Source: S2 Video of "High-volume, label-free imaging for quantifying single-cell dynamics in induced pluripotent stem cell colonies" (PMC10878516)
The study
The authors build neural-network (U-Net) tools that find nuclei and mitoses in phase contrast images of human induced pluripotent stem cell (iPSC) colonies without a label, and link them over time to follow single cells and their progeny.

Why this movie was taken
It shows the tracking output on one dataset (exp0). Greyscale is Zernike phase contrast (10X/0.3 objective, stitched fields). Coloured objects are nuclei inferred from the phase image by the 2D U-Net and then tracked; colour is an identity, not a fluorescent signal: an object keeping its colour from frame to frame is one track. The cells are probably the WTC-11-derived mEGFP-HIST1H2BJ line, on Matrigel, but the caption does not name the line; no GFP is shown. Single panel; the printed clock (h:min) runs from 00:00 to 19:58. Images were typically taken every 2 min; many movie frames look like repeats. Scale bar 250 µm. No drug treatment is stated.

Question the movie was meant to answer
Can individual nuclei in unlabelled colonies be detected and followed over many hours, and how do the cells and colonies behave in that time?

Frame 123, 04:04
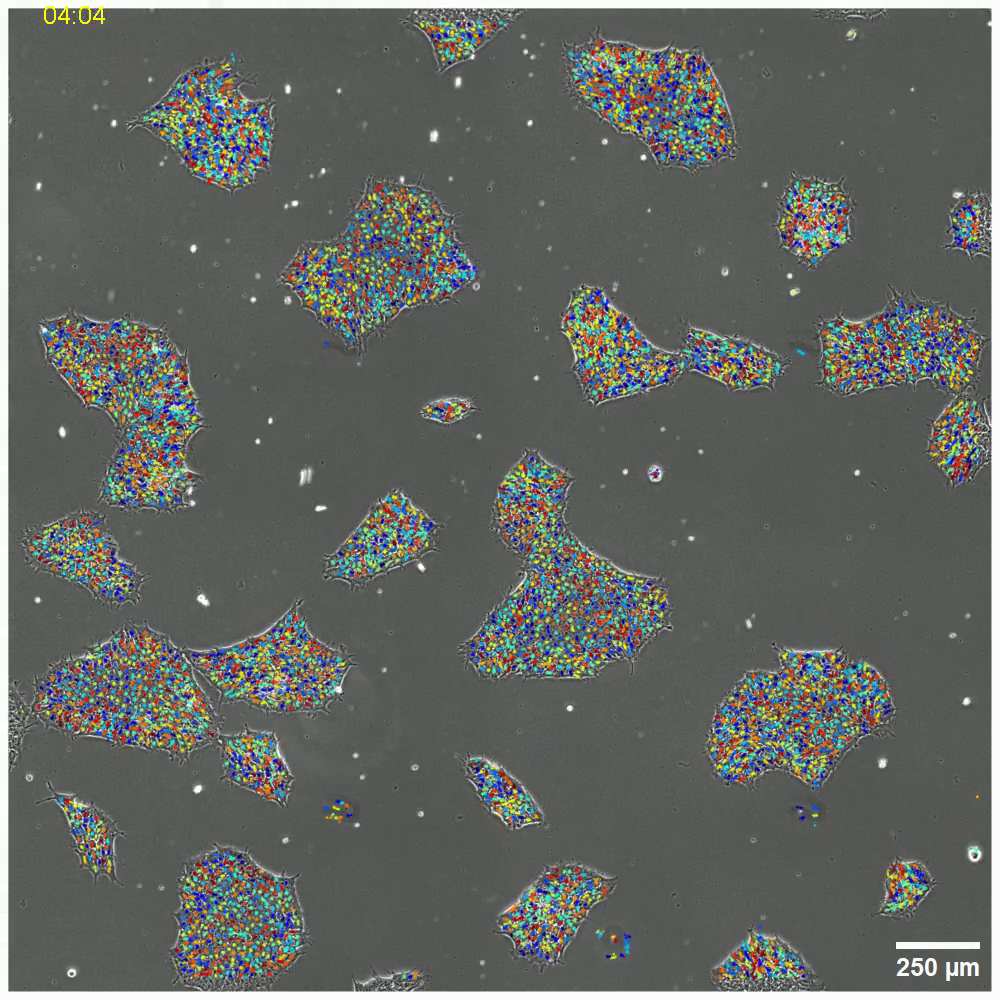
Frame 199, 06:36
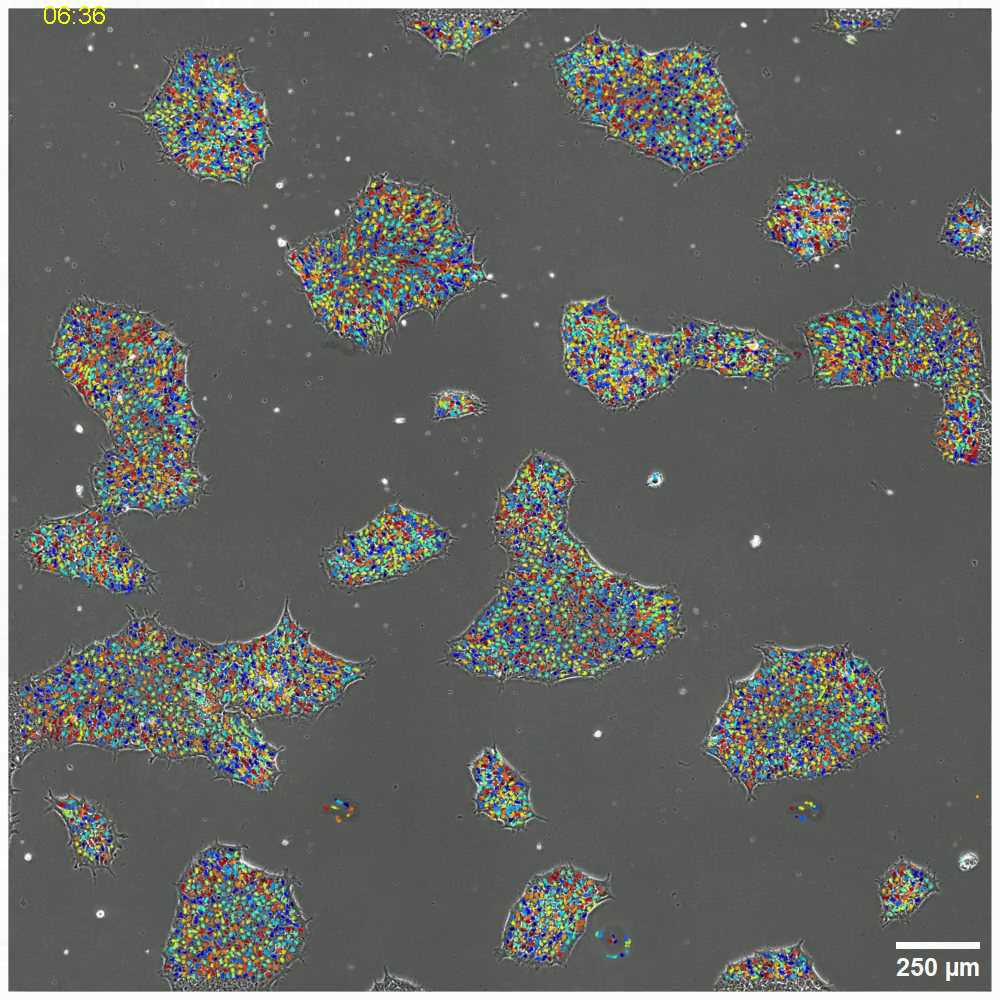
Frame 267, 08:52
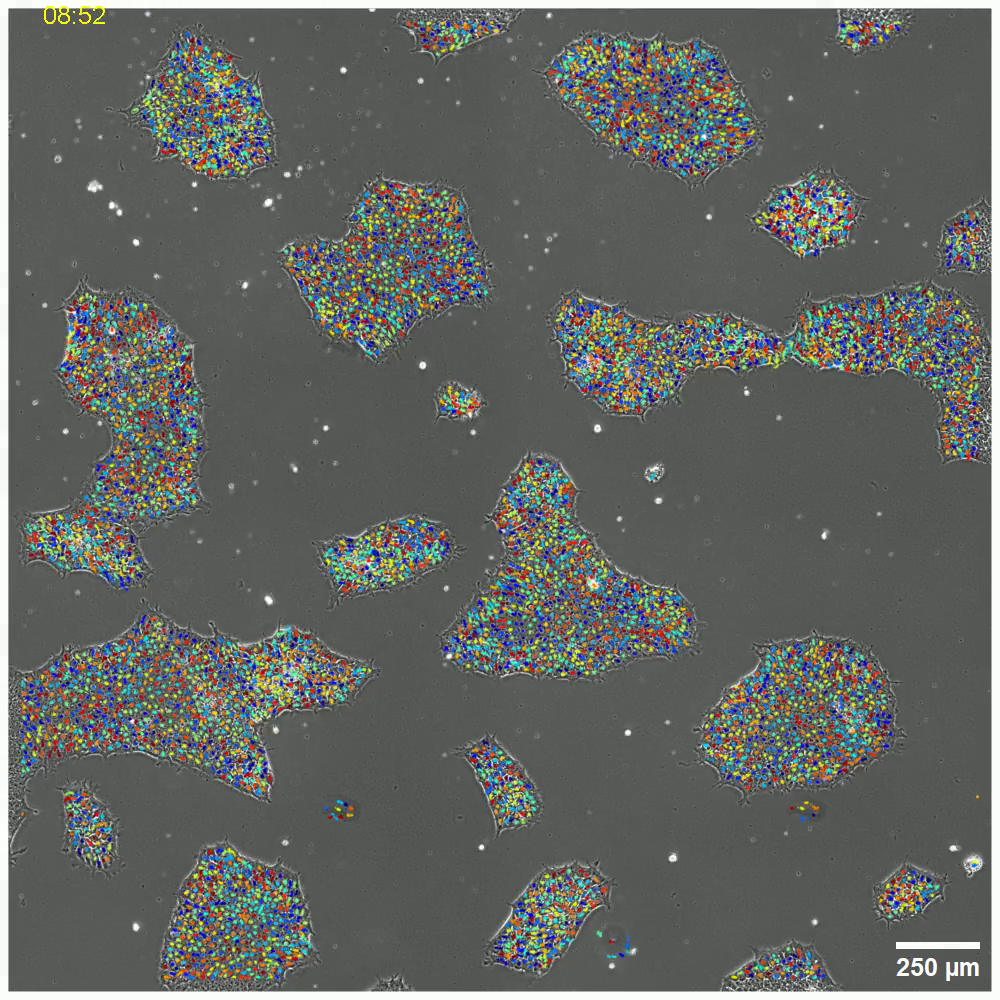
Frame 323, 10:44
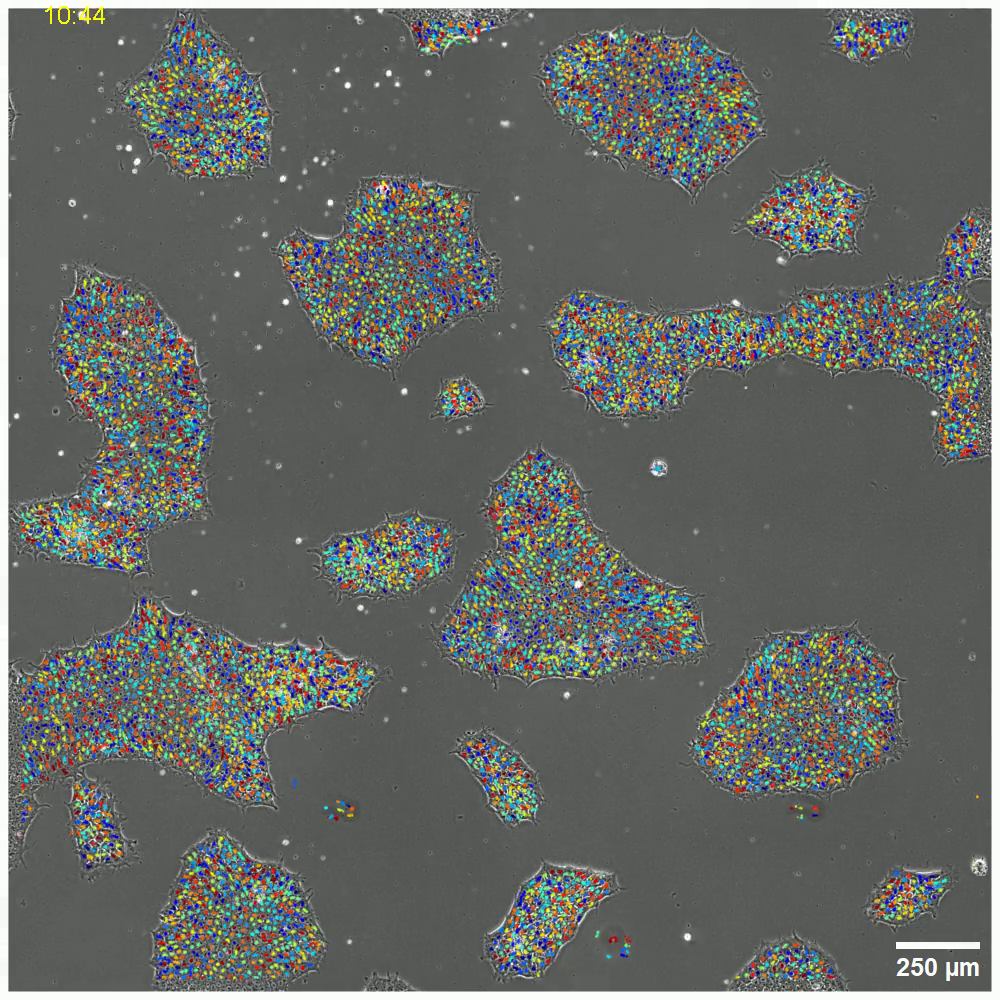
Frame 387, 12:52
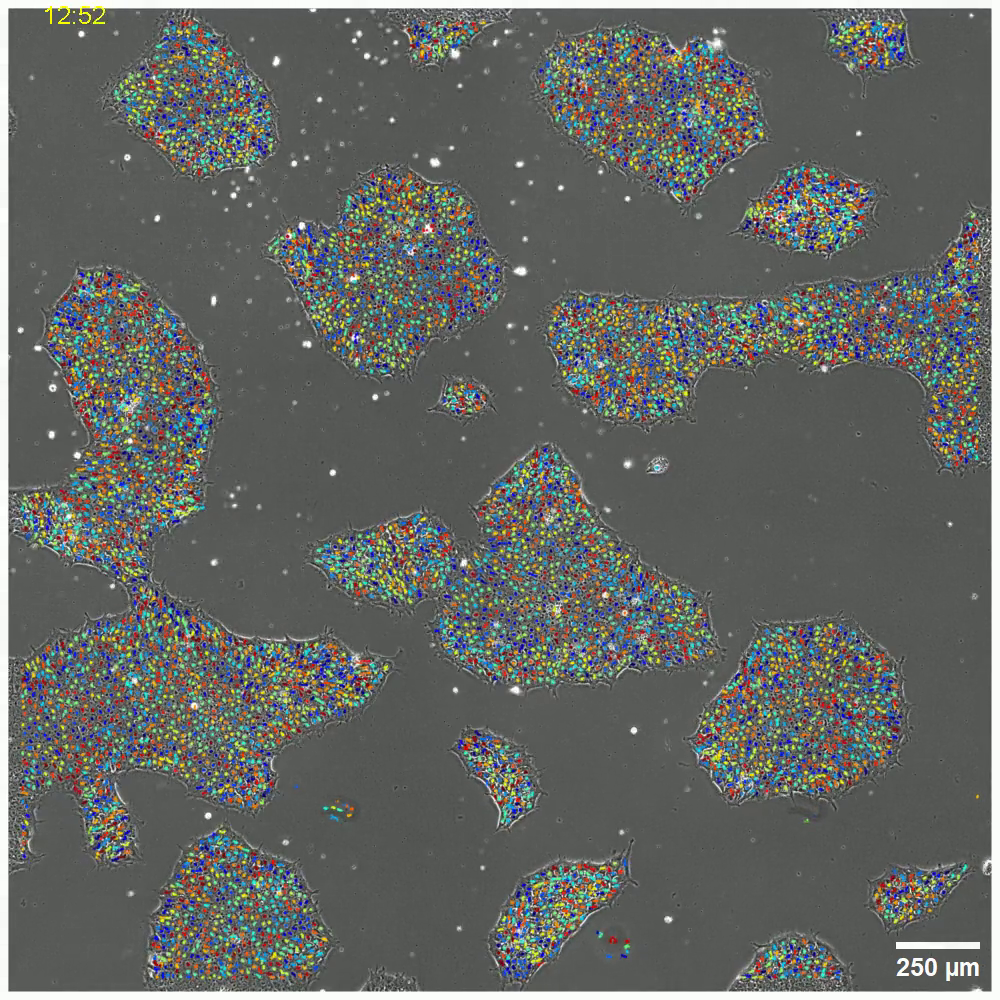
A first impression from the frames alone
Cell density step persists for hours across a fused seam, then evens out. Seen: when the two colonies zip together, the left sheet has well-spaced nuclei and the right lobe has crowded ones. The step, with a phase-bright line near the seam, is still visible from about 05:06 to about 11:20. The right lobe looks most crowded around 08:32-10:48, just after its upper corner draws in. It then lengthens into a wedge, and by about 13:40-14:48 the density looks nearly uniform. Known: pressed epithelial sheets can relax compression by flow or flattening. Inference: the margins join within an hour, but mechanical equilibration across the seam takes most of a working day. The notes describe the seam closing, not this slow decompression.

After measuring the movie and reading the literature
Merged stem-cell colonies keep unequal crowding for hours
After two stem-cell colonies merged, one half stayed more crowded for about eight hours, but the crowding was strongest deep inside that half rather than at the join, and what evened it out could not be settled from one example.

The decisive tests for cause, stress measurement and GFP counts on repeated fusions, cannot be done with these movies. What follows is a description of one fusion, with the other fusions in the same field as context.

Two colonies at the lower left meet at about 4 h. I followed coloured nuclei and gave each its colony of origin; the populations stay on their own sides. The right half is 10-18% denser by count from about 6 to 15 h and equal by 17-18 h. Corrected for merged objects the peak is about 40%, and an area-only check also gives about 1.4, though it assumes equal growth in both halves. At the peak none of 15 pairs of isolated colonies differ as much. The contrast is therefore real in this fusion.

It is not a step at the join. Densities were similar at first contact (1.02 by count, 1.07 corrected), after a small earlier difference. The contrast then grew as the left sheet thinned while the right lobe stalled and drew in its upper corner. At its strongest, tissue on either side of the join was similarly spaced, and the crowded region began about 130 µm inside.

Whether the join sets the pace of evening out is unresolved. Against it: 6 of 6 isolated colonies also thinned over the same hours, and tracked right-lobe nuclei did not drift toward the sparse side. The boundary first moved about 41 µm toward the dense half. For it: the right lobe lost corrected density faster than all 6 isolated colonies, and the boundary later came back about 20 µm. Few nuclei in the crowded core could be tracked, so local flow there is open. I favour separate spreading histories plus a transient corner retraction, at about 55%; the retraction's causal role is untested.

Across 13 fused pairs, which are not independent, density ended nearer equality in 8 by count and 10 when corrected. The boundary moved toward the sparser side in 6. No rule follows. Movie S3 shows one of these pairs at higher magnification: a mismatch that predates contact and fades over more than 10 h.

In the parts read, including every figure and supplement opened that shows exp0, the source paper does not treat fusion. MDCK collision work already describes unmixed boundaries, lasting mismatch and 15-20 h of relaxation. What is left as new is a descriptive iPSC case with a different boundary movement.

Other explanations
1. Slow mechanical equilibration across the join (first reader), about 30%. For: the contrast lasts about 8 h and fades; the right lobe loses corrected density faster than 6 of 6 isolated colonies; 10 of 13 pairs end nearer equality when corrected; MDCK collisions relax over 15-20 h. Against: contrast grows after contact; spacing beside the join is alike at 300-325; boundary direction follows the density difference in only 6 of 13 pairs; isolated colonies also thin.

2. Detection in thick, phase-bright tissue as the whole cause, about 10%. For: the corrected peak relies on blob area, and large merged blobs are commoner in the right lobe (15-20% against 8% at frames 284-332); nuclei in crowded areas are segmented poorly. Against: apparent doubling time in the right lobe is 30.6 h then 9.9 h while the left stays 11.7-12.0 h, as undercounting during crowding would give. That is indirect: isolated colonies ranged 6.9-42.3 h. No GFP count was available.

3. Recovery from medium-change retraction, under 5%: described for small colonies early in a series; does not explain a peak at 10 h.

4. More division or less death in one lobe: untested; mitotic rate in the paper does not depend on edge distance, which does not compare colonies.

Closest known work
PMC9276766 (Self-assembly of tessellated tissue sheets, Nat Commun 2022; opened). Same: identical sheets meet, do not mix, keep a density mismatch after contact and behave as separate tissues for hours; boundary motion lasts 15-20 h, then stops. Different: MDCK, millimetre sheets, imposed mismatch, boundary moving down the density gradient. Left as new: iPSC colonies, contrast growing after contact, boundary direction not following density (6 of 13 pairs); descriptive only.

PMC13494834 (confined sheets converge to one density on release; abstract only): convergence without a join.

PMC6814789 (merging hESC colonies and clonality; abstract only): merging, not density.

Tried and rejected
First S3 analysis void (scale bar misread as 28 px); redone with 123 px. Whole-field labelling returned nothing in a check and was rerun. The first all-pairs test returned nothing; a lighter version ran. Right-lobe values after about frame 520 in a check include another colony; whole-field labels replaced them. Rejected: that the contrast lies within ordinary spread between colonies (0 of 15 isolated pairs reach it at the peak), and that unequal density always fades after fusion (5 of 13 pairs did not converge by count, 3 of 13 corrected). A rule that the dense side displaces the sparse side was not supported (6 of 13). Raw phase or GFP counts were not possible with the movies supplied.

